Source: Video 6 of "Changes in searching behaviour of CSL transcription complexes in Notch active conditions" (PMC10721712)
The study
The authors track single molecules of the Notch pathway transcription factor CSL, its co-activator Mastermind and its co-repressor Hairless in live, dissected salivary glands of third-instar Drosophila larvae, whose nuclei are large with polytene chromosomes. They compare nuclei with and without Notch activity.

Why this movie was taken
It is the Hairless recording in the Notch-On condition, where a constitutively active Notch (UAS-NΔECD, driven by 1151-Gal4) is expressed in the gland. Hairless carries a HaloTag and is expressed at endogenous levels from a genomic rescue construct. It is sparsely labelled with the TMR Halo ligand (10 nM, 15 min, then washed), so that bright spots report individual labelled molecules. Single greyscale panel, one salivary gland nucleus, continuous 561 nm illumination, 50 ms exposure. The printed clock runs from 0 to 50 sec. Scale bar 10 µm. The nuclear outline is not marked.

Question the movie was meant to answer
How do single Hairless molecules move in a nucleus where Notch is active, and how long do they stay in one place?

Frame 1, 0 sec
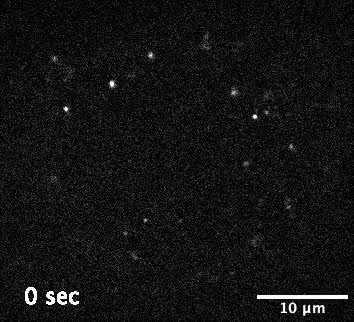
Hairless is the co-repressor of the Notch pathway. It does not bind DNA itself, but docks on the DNA-binding protein CSL and brings in Groucho and CtBP to keep target genes silent. Notch lacking its extracellular domain is cleaved without ligand, and the released intracellular domain competes with Hairless for CSL and recruits Mastermind to activate transcription. This gland expresses that active Notch, so both kinds of complex can form in the same polytene nucleus. The movie asks whether Hairless still engages chromatin there, and for how long.

At the start, a sparse labelled fraction of Hairless is visible: roughly a dozen or more spots spread over some 25 µm, a plausible span for one of these giant nuclei. A few are compact and bright, as expected of molecules that barely moved during the 50 ms exposure, probably held on chromatin through CSL. Others are faint and smeared, which could mean diffusion during the exposure or a position out of focus. The middle of the field is nearly empty; it may hold the nucleolus or simply few labelled molecules in this plane. Most Hairless is probably unlabelled, so dark regions need not lack it. One frame cannot separate bound from briefly paused molecules; that needs persistence over time.

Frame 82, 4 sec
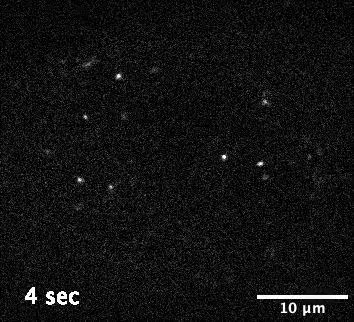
Hairless is turning over on a mixed timescale: most labelled molecules stay in view for under a second, while a few hold one position for about two seconds, as expected if they are held on chromatin, probably through CSL. On the right side of the occupied region, two modest spots from the start keep their positions, one until about 1.9 sec and the other until about 2.4 sec. Low on the left, a brighter molecule is just as still from 0.7 to 2.7 sec, then is lost abruptly. A pair on the right, about 1 µm apart, is visible from about 2 to 4 sec, but its members shift by about half a micrometre, which fits confined motion or exchange better than two fixed sites.

The brightest starting molecules were gone from their positions within a second, so I leaned too heavily on compactness as a sign of binding; persistence is the better test. New spots at 4 sec show that labelled Hairless keeps entering the focal plane or slowing within it. Each loss could be unbinding, bleaching or drift out of focus. Some Hairless therefore still pauses at fixed places with Notch active, though these few tracks cannot give a residence time.

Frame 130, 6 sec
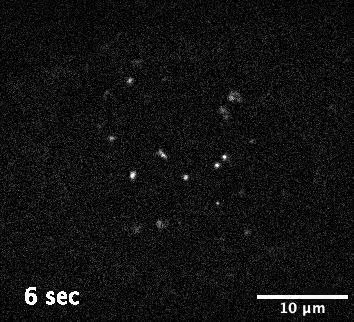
Two Hairless molecules stay put for almost the whole of this interval while most of their neighbours come and go. On the right side of the occupied region, a bright spot holds the same place from just before 4 sec to the end, more than 2.5 seconds, as expected of a molecule held on chromatin, probably through CSL. A dimmer molecule at the upper right is equally still over nearly the same time. A third appears nearer the nuclear centre just before 5 sec and keeps its place for more than a second. A neighbour then appears about half a micrometre away, and by 6 sec only one spot remains, closer to the neighbour's position. That could be loss of the first molecule or a short displacement.

Meanwhile the left-hand spots present at 4 sec are gone by about 5 sec, one of them after more than two seconds at its site, and smeared signals suggest other molecules still diffusing. Spots now in the central gap weaken my suggestion that a nucleolus keeps Hairless out there. Active Notch therefore does not abolish longer Hairless stays, though bleaching could still shorten them.

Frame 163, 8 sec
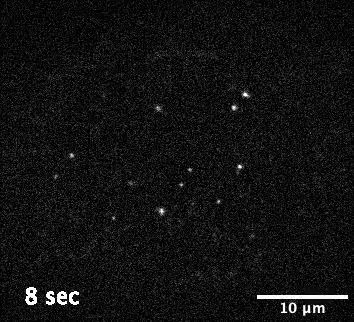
Some Hairless molecules now hold fixed positions while others shift locally, so slow behaviour comes in at least two forms. A dim molecule low on the right side of the nucleus stays within about 0.15 µm throughout, as expected if it is held on chromatin, probably through CSL. Because it barely moves, whole-nucleus drift cannot explain the other displacements. The spot nearer the centre shifts by nearly 1 µm in small steps between 6 and 7 sec, then settles; a partner appears about 2 µm away, and both hold their places to 8 sec. This could be one molecule exploring locally before binding, or successive molecules.

A bright spot at upper right appears at 7 sec and changes position by 0.5–1 µm between views, fitting confined motion or replacement more than stable binding. The right-hand spot that lasted from 4 sec is gone by 7 sec. Visible molecules fall to a few, then recover, so unbleached Hairless still supplies this plane.

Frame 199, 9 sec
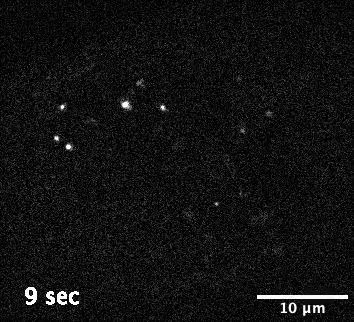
Hairless holds on chromatin can last longer than earlier tracks suggested, even with Notch active. The dim molecule low on the right side of the nucleus is still there, so this site has been occupied for about 4 seconds. It moves only about 0.3 µm over this interval, which fits bound Hairless carried by local chromatin motion, though replacement at the same site is possible. Near the centre, one of the two spots disappears within about half a second, while the other stays almost fixed for about 1.7 seconds before it too is lost. Their separate losses fit independent unbinding or bleaching better than a shift of the whole focal plane.

At the upper right, the wandering molecule is lost by 8.5 sec. A separate bright molecule, about 2 µm away and already present beside it, holds its site almost without movement for nearly a second, so confined motion and a fixed hold occur side by side here. Fresh molecules appear on the left and upper side. One keeps its position for over half a second, while others shift or smear, probably still diffusing.

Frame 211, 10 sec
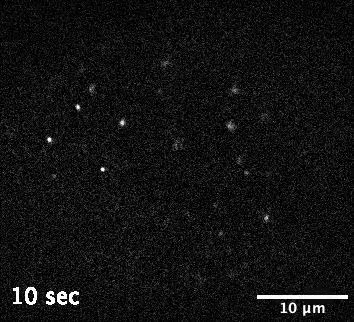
Hairless is leaving and engaging within fractions of a second on the left side of the nucleus, while other molecules creep rather than stay fixed. A bright left-hand molecule holds its site at nearly constant intensity for about 0.4 second, then vanishes abruptly, fitting either photobleaching or rapid release. The brightest upper spot is somewhat dimmer in its last view before it disappears, which could simply be a loss partway through that exposure rather than two labelled molecules lost in turn.

A new molecule near the upper left stays fixed for about half a second, probably on chromatin. It lies about 1.7 µm from the spot it succeeded, so replacement or a fast hop could explain it. By contrast, a lower-right molecule advances by nearly 1 µm in small steps, probably through confined diffusion or weak, repeated contacts. The long-lived dim molecule loses about half its brightness while slipping some 0.4 µm from its original place, extending its likely stay to nearly 5 seconds. Fading that comes with movement fits chromatin carrying it out of focus better than release.

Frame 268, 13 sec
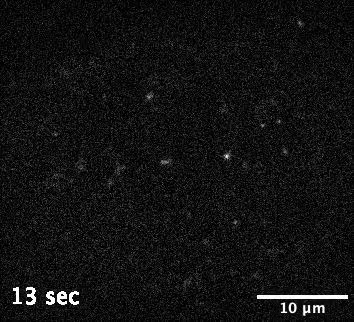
Hairless keeps exchanging quickly in this nucleus, and the longest stays belong to dim molecules rather than the brightest ones. On the right side, a dim, compact molecule appears late in the 11th second and holds its site until after 13 sec, about 1.5 seconds with almost no displacement, as expected if CSL tethers it to chromatin. A second dim molecule, lower and left of centre, stays fixed for about 1.5 seconds before it is lost, while the first remains. Fainter still, a site low near the midline stays occupied throughout. The earlier long-lived molecule, low on the right, creeps and fades until about 11.7 sec, so its stay was close to 6 seconds.

By contrast, none of the four bright left-hand molecules at 10 sec keeps its site for half a second, and later bright spots vanish equally fast. Release followed by diffusion, or bleaching, could explain this; their extra brightness might reflect several labelled molecules together. Bright spots almost disappear late in the 11th second, then return, so a mobile, unbleached pool still feeds this plane.

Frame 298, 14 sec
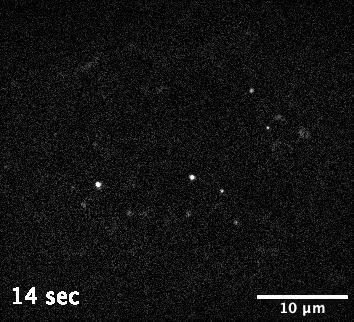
Several Hairless molecules now hold fixed sites on the right side of the nucleus, and their stays end independently. The brightest molecule at 13 sec keeps its place to within about 0.1 µm for just over a second. It then drops abruptly to a faint trace at the same site and disappears, fitting bleaching or release of the main label, or slippage out of focus. A molecule about 4 µm below it appears late in the 13th second and stays fixed for a full second. A dimmer one lower still barely moves throughout, nearly two seconds in all. Both persist while the first is lost, so a focal shift of the whole nucleus is unlikely. All three are probably held on chromatin through CSL.

The bright molecule's stay weakens my contrast between short-lived bright spots and long-lived dim ones. On the left, most signals still last half a second or less, probably reflecting diffusion or brief contacts, but one dim molecule near the left edge keeps its site for about 1.4 seconds. The two brightest spots at 14 sec are new, so their persistence is untested.

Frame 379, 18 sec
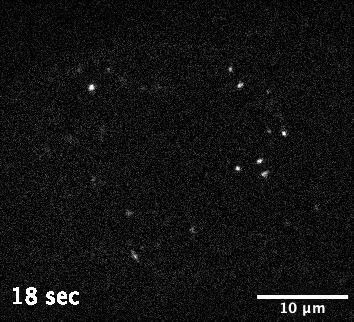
Hairless can stay on chromatin for many seconds in this Notch-active nucleus, probably through CSL, while most other molecules turn over within a second. A dim molecule low and left of centre is at the same site, within about 0.1 µm, in every view, for about four seconds. It lies only 0.4 µm from a site that emptied just before 13 sec, so this stretch of chromatin may be used more than once. Another, lower right, is just as still until it disappears shortly before the end, after nearly 6 seconds. Between them a still fainter site, filled since before 10 sec, empties at about 18.5 sec, nearly 9 seconds in all. Successive binding could also explain these tracks.

On the upper right, one molecule holds for over a second and fades while its neighbour, about 2 µm away, stays bright, fitting independent release or bleaching. A left-hand molecule lasts almost two seconds while wandering within about 0.8 µm, more like confined motion than a fixed hold. Both brightest molecules at 14 sec are gone by the next view. Three spots now lie within about 3 µm on the right, but their recent arrival cannot distinguish a shared binding region from chance.

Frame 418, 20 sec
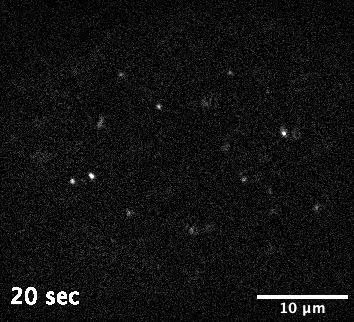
Several Hairless molecules now stay bound for the full two seconds or so, probably to chromatin through CSL, while the rest keep exchanging. A bright molecule on the right side moves by no more than about 0.1 µm in any view, so bright signals too can mark long stays. A dim one near the right edge is equally still. The dim site low and left of centre also remains occupied, extending its likely stay to about 6 seconds, although successive binding or a fluorescent contaminant could look the same.

An upper-right molecule behaves differently, wandering within about half a micrometre while its brightness rises and falls, which fits motion of a tethered molecule through the focal plane. The three right-hand spots seen together at 18 sec have lost their grouping within a second, so they give little support to a shared, stable binding region. Near the upper centre, a molecule holds for over half a second, then a spot appears more than 1 µm away, by a hop or replacement. The bright left-hand pair formed too recently to judge.

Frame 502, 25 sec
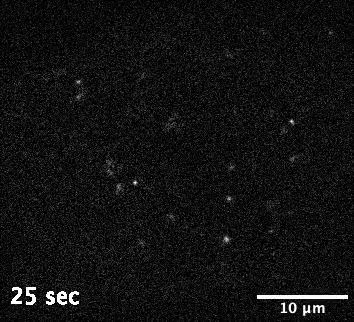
Some Hairless stays now approach ten seconds despite active Notch. The dim site low and left of centre stays occupied, within about 0.1 µm, until 23.6 sec, then empties abruptly, extending its likely occupancy to about 9 seconds. Its loss slightly weakens the contaminant explanation. The right-edge molecule lasts until about 24.2 sec, nearly 6 seconds, and two sites right of centre each last over four. On the upper right, a bright signal drops in one step to about a third soon after 21 sec, and the remainder holds close by to nearly 25 sec; partial bleaching, defocus or a second labelled Hairless could explain this.

Near the top, one molecule alternates between dim and bright for over 2 seconds while shifting by about half a micrometre, fitting bound chromatin moving through focus better than dye flicker alone. A new left-hand pair, about 1 µm apart, holds for over a second.

Between 23.3 and 23.6 sec, the top molecule, then the brighter pair member and the central molecule, then the low-left site are lost, while the dimmer pair member and several right-hand sites persist to about 24 sec or later. Each loss is abrupt, without blurring or displacement, so separate release or bleaching fits better than a tilt of the nucleus.

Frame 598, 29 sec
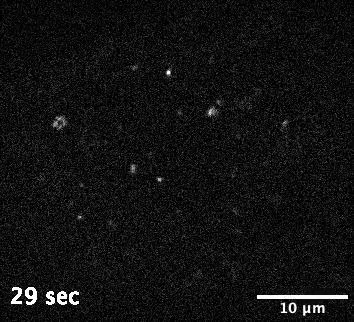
Hairless is still held for seconds at several sites while most labelled molecules around them are exchanged in under a second. On the right side of the nucleus, just below centre, a modest molecule seen at 25 sec keeps its position within about 0.1 µm until 29.4 sec; it arrived before 24 sec, so its stay is about 5.6 seconds. That stillness fits tethering to chromatin, probably through CSL; its end could be release or bleaching.

At the upper left, two molecules about 1.6 µm apart hold fixed sites together for nearly three seconds, until soon after 27 sec, and are then lost about a quarter of a second apart. They could occupy neighbouring sites on one chromosome region, though chance is possible. Left of centre, a slightly broad signal stays within about 0.3 µm for just over a second from 28 sec. The brightest molecules mostly last one view, so they are probably brief contacts or short-lived labels.

Late in the 29th second a left-hand molecule appears as a ring about 1.5 µm wide and keeps its place for about 0.4 second, most simply a held or slow molecule out of focus rather than a Hairless-coated structure. So I leaned too readily on diffusion to explain broad, faint signals.

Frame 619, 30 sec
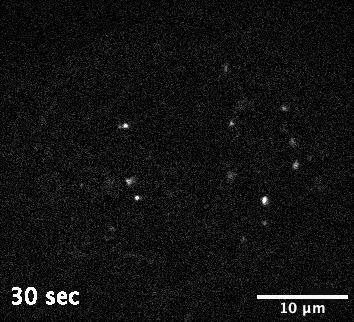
Hairless now shows two kinds of restraint side by side: fixed holds and confined wandering. Low and left of centre, one molecule keeps its site and brightness for about half a second and is still there, probably on chromatin through CSL. Nearby, two dim molecules about 4 µm apart jitter by roughly half to one micrometre for most of this second. Their steps do not match, so drift of the nucleus cannot explain them; weak repeated contacts or trapping between chromosomes could.

On the upper left, a dim molecule that has held its site for most of a second is joined within about 0.5 µm by a brighter one, and this close arrangement lasts over a third of a second. Two Hairless molecules may share a locus, though chance is possible.

On the upper right, a broad signal sharpens and brightens as the molecule comes into focus, then vanishes. Another broad patch stays in place for most of the interval, supporting held but out-of-focus molecules. The ring-shaped molecule is lost at once, by release, bleaching or a further change of depth.

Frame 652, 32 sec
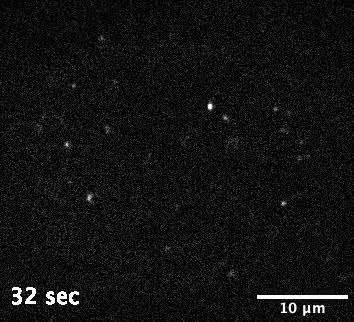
Hairless holds that looked firm at 30 sec prove short, and confined wandering lasts longer. The bright, fixed molecule low and left of centre keeps its site for another quarter of a second, then vanishes abruptly, fitting bleaching or release after under a second or so. The upper-left pair becomes a single spot shifted about 0.4 µm, then empties, so I have little support for two Hairless molecules sharing a locus. A dim signal lower left persists through both losses, which argues against a focal shift across that side.

That dim signal jitters within about 0.6 µm for some 1.5 seconds. An upper-right one roams over about 1.5 µm throughout, through weak, repeated contacts or trapping between chromosomes, though exchange between molecules is possible. Near the bottom, another dim molecule appears by late 31 sec and stays within 0.1 µm for almost a second, probably held on chromatin through CSL.

Visible molecules thin out around 31 sec, then return to a dozen or so, so unbleached Hairless still supplies this plane.

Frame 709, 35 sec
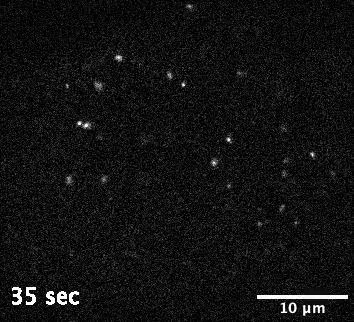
Hairless holds chromatin sites for one to a few seconds on the right side of this nucleus, while the left side exchanges faster. Right of centre, a molecule present from 32.9 sec keeps its site within about 0.1 µm to 35 sec. Between about 33.4 and 34 sec its signal falls to roughly a quarter, without clearly vanishing, then recovers in one step. Dye flicker or a brief excursion out of focus would explain that; one Hairless leaving and another binding the same site, probably through CSL, is less needed. Below it, a dimmer molecule appears at 34.1 sec and stays fixed for over a second, and another farther right holds from 33.9 sec to the end. A dim one low in the nucleus lasts about 2 seconds before it is lost, though its neighbours remain.

On the left, two bright molecules are gone by 34 sec, one after about 1.5 seconds. Of their successors, one stays fixed for a second and gains a neighbour about 0.8 µm away, too recent to call a shared locus. Another shifts by about 0.7 µm, then over 1 µm, fitting local wandering or replacement.

About twenty molecules are visible at 35 sec, so bleaching has not yet exhausted the labelled Hairless pool.

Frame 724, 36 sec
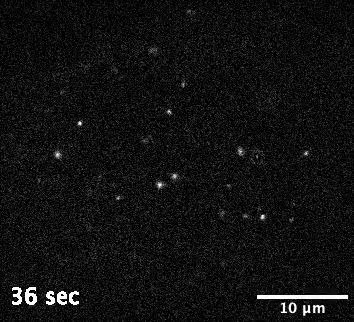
On the left side, Hairless shows both stable holding and brief contact. The left-hand molecule that had just gained a neighbour keeps its site within about 0.1 µm in every view, taking its stay to nearly 2 seconds, probably on chromatin through CSL. The neighbour is lost almost at once, so the pair gives little support for a shared locus. A dimmer molecule near the upper centre and one right of centre are equally still. A broad central patch also stays put, probably a held molecule out of focus.

Two brighter molecules right of centre are lost a few tenths of a second apart, fitting independent release or bleaching. Further right, the dim, slightly blurred molecule held since about 34 sec begins to smear along one line; within about 0.2 second the smear becomes a bright streak about 2 µm long on the same axis, and by the next view it is gone. This fits a Hairless molecule released after about 2 seconds and moving fast along a confined path, though a second molecule passing through is possible. The right-edge molecule instead wanders within about 1 µm, fitting weak contacts or confinement.

Two neighbours about 1.8 µm apart appear together near the centre and hold so far.

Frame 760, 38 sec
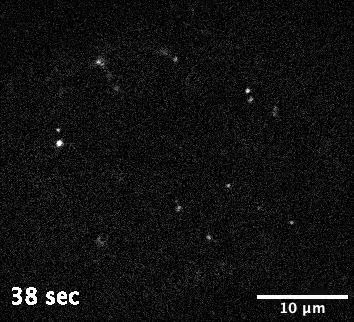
Hairless keeps holding chromatin on the right side of the nucleus while most of its left and central sites empty. Right of centre, a modest molecule stays within about 0.1 µm in every view for nearly 2 seconds, probably tethered through CSL. Two neighbours are equally still for about 1.5 seconds before both are lost by 38 sec.

Of the central pair, one member vanishes within a third of a second and the other lasts almost a second longer, fitting independent release or bleaching. Both bright left-hand molecules leave their sites within about half a second.

Early in the 37th second, an upper molecule, a low-left one and the remaining central one are lost in turn over about 0.3 second, each at full brightness and without shifting, while four right-hand sites persist. Successive losses like these fit separate release or bleaching better than a tilt or change of focus.

A new left-hand pair, about 1.5 µm apart and one very bright, then holds for about half a second; the bright member may carry several labelled molecules. Lower right, another molecule creeps about 0.6 µm, fitting confined motion.

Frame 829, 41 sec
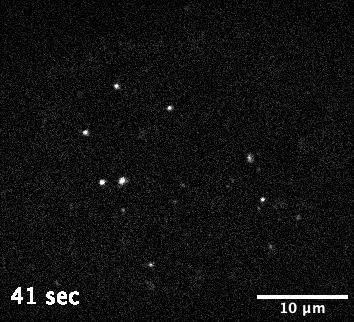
Hairless keeps long holds on the right side of this Notch-active nucleus, while bright left-hand molecules turn over in half a second or less. On the upper right, two molecules about 1 µm apart each stay within roughly 0.1 µm, together for about 1.7 seconds. The brighter is lost just before 40 sec; its neighbour lasts about 1.4 seconds more, fitting independent release or bleaching. They could mark two CSL sites on one chromosome region, though chance remains possible. Right of centre, the dim site filled at 34 sec is still occupied, now for over 7 seconds. A second dim site, about 4 µm away, has lasted as long, and a brighter molecule about 1 µm from it has now held for a second.

Both members of the left-hand pair vanish within half a second, so I had little basis for suggesting that the bright one carried several labels.

By 41 sec five bright left-hand molecules have appeared. One sharpens at the site of a blurred predecessor, probably by settling or coming into focus; the others' persistence is untested. Labelled Hairless is clearly not exhausted.

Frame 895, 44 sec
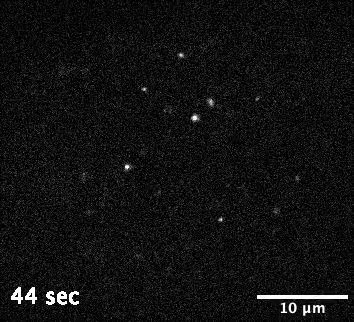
Hairless completes long stays on the right side, while most of the bright left-hand molecules prove brief. The bright right-hand molecule that had held for a second keeps its site within about 0.1 µm until it is lost soon after 44 sec, just over four seconds in all, fitting tethering to chromatin, probably through CSL. The dim site about 1 µm from it empties a second earlier, after about 9 seconds, and the dim site right of centre is still occupied after more than 10. A new neighbour about 5 µm from the bright molecule persists across its loss. These separate endings favour release or bleaching over a focal shift.

Of the five left-hand molecules, four leave their sites within about half a second and the fifth by a second. A dim upper-left one then stays fixed for over a second. Right of centre, another roams within about 1 µm for over 1.5 seconds, fitting confinement or replacement.

Near the top, a broad signal sharpens in place by 44 sec, supporting a held molecule entering focus. A dim left-hand site likewise brightens without moving after about a second; refocusing or a second labelled Hairless could explain it.

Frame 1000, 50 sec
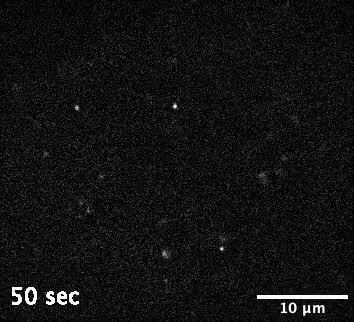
Hairless keeps engaging chromatin to the end of this Notch-active recording, with stays from under a second to, at one site, about 16 seconds. Right of centre, the dim site filled at 34.1 sec is still occupied within about 0.1 µm at 50 sec, the longest occupancy in the movie. One lasting tether is the simplest reading; serial binding at one spot, or a label stuck there, could look the same. A compact molecule below it keeps its site until 48 sec, about four seconds, fitting tethering through CSL followed by release or bleaching. A broad signal farther right lasts over three seconds, shifting only about 0.3 µm, probably a held molecule out of focus, and a dim left-hand site stays filled from 44 sec to the end.

At 46 sec about ten molecules crowd the lower right within some 9 µm. Only a few remain a second later, so this is transient engagement or a local change in focus rather than a lasting Hairless hub. A molecule near the top instead moves by nearly 1 µm per view, through local wandering or replacement.

At 50 sec, two compact molecules still hold their sites from 49 sec, and several others are visible. Active Notch therefore leaves Hairless able to bind, but whether it shortens binding needs bleaching-corrected comparison with Notch-Off nuclei.

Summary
Hairless represses Notch targets by docking on DNA-bound CSL, where it competes with the Notch intracellular domain. In this Notch-active nucleus, labelled Hairless kept engaging fixed sites throughout, probably chromatin through CSL. About nine in ten tracked signals lasted under a second. A minority held within about 0.1 µm for one to six seconds, including right-hand molecules at 24–29 and 40–44 sec. A few dim sites stayed occupied far longer: two low near the centre for about 9 seconds each (10–18 and 15–24 sec), another lower right for 9 (34–43 sec), and one right of centre for about 16 (34–50 sec), though successive binding could produce these. Other molecules wandered within 0.5–1.5 µm, clearest at 30–32 sec. Near 36 sec a molecule held for 2 seconds smeared into a 2 µm streak and vanished, probably release. Neighbours usually disappeared independently; even the clustered losses near 23 and 37 sec were staggered over about 0.3 second, which fits separate release or bleaching better than focal shifts. About ten molecules were visible on average from start to end, with about twenty at 35 sec, so an unbleached pool kept supplying this plane. No lasting cluster appeared.

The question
The movie answers partly. Hairless shows at least three behaviours with Notch active: fixed holds (15–24, 24–29, 34–50 and 40–44 sec), confined wandering (8 and 30–32 sec) and probable fast movement (the streak near 36 sec). Stays range from a fraction of a second to several seconds, perhaps 16 at one site. Active Notch thus does not prevent Hairless from engaging chromatin-like fixed sites. That agrees with earlier work in this gland, where Hairless increased at E(spl)-C when Notch was activated; in Notch-Off nuclei, photobleaching recovery suggested that under 20% of Hairless is bound, for about 0.5–2 seconds (PMC5855320). The movie gives no true residence time, because bleaching, blinking and defocus also end tracks, fast molecules are undercounted, and site re-use can lengthen apparent stays. CSL is not visible, so tethering through it is inferred. Whether Notch changes these stays needs Hairless in Notch-Off nuclei.

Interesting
1. Some sites may be used again. Low and left of centre, a molecule was lost just before 13 sec, and after 2 empty seconds another settled 0.4 µm away and stayed to 24 sec. Repeated binding on one stretch of chromatin is possible, but so is chance or return of the same blinking molecule after chromatin motion; confidence is low. Measuring dye blinking in fixed glands and marking a target locus such as E(spl)-C would help.

2. Some molecules roam locally without settling (30–32 sec). Hairless could be making weak, repeated contacts, or be trapped between polytene chromosomes. I am fairly confident of the restricted motion, less so that each is one molecule. Faster imaging with labelled DNA, and a Hairless mutant unable to bind CSL, could separate these.

3. Two close pairs were steady: upper-left molecules about 1.6 µm apart for nearly 3 seconds (24–27 sec), and upper-right ones about 1 µm apart for 1.7 seconds (38–40 sec). They might occupy neighbouring sites on one chromosome region, but chance is quite possible, and other pairs broke up quickly. Comparing pair frequency with randomised positions, alongside labelled CSL, would test this.

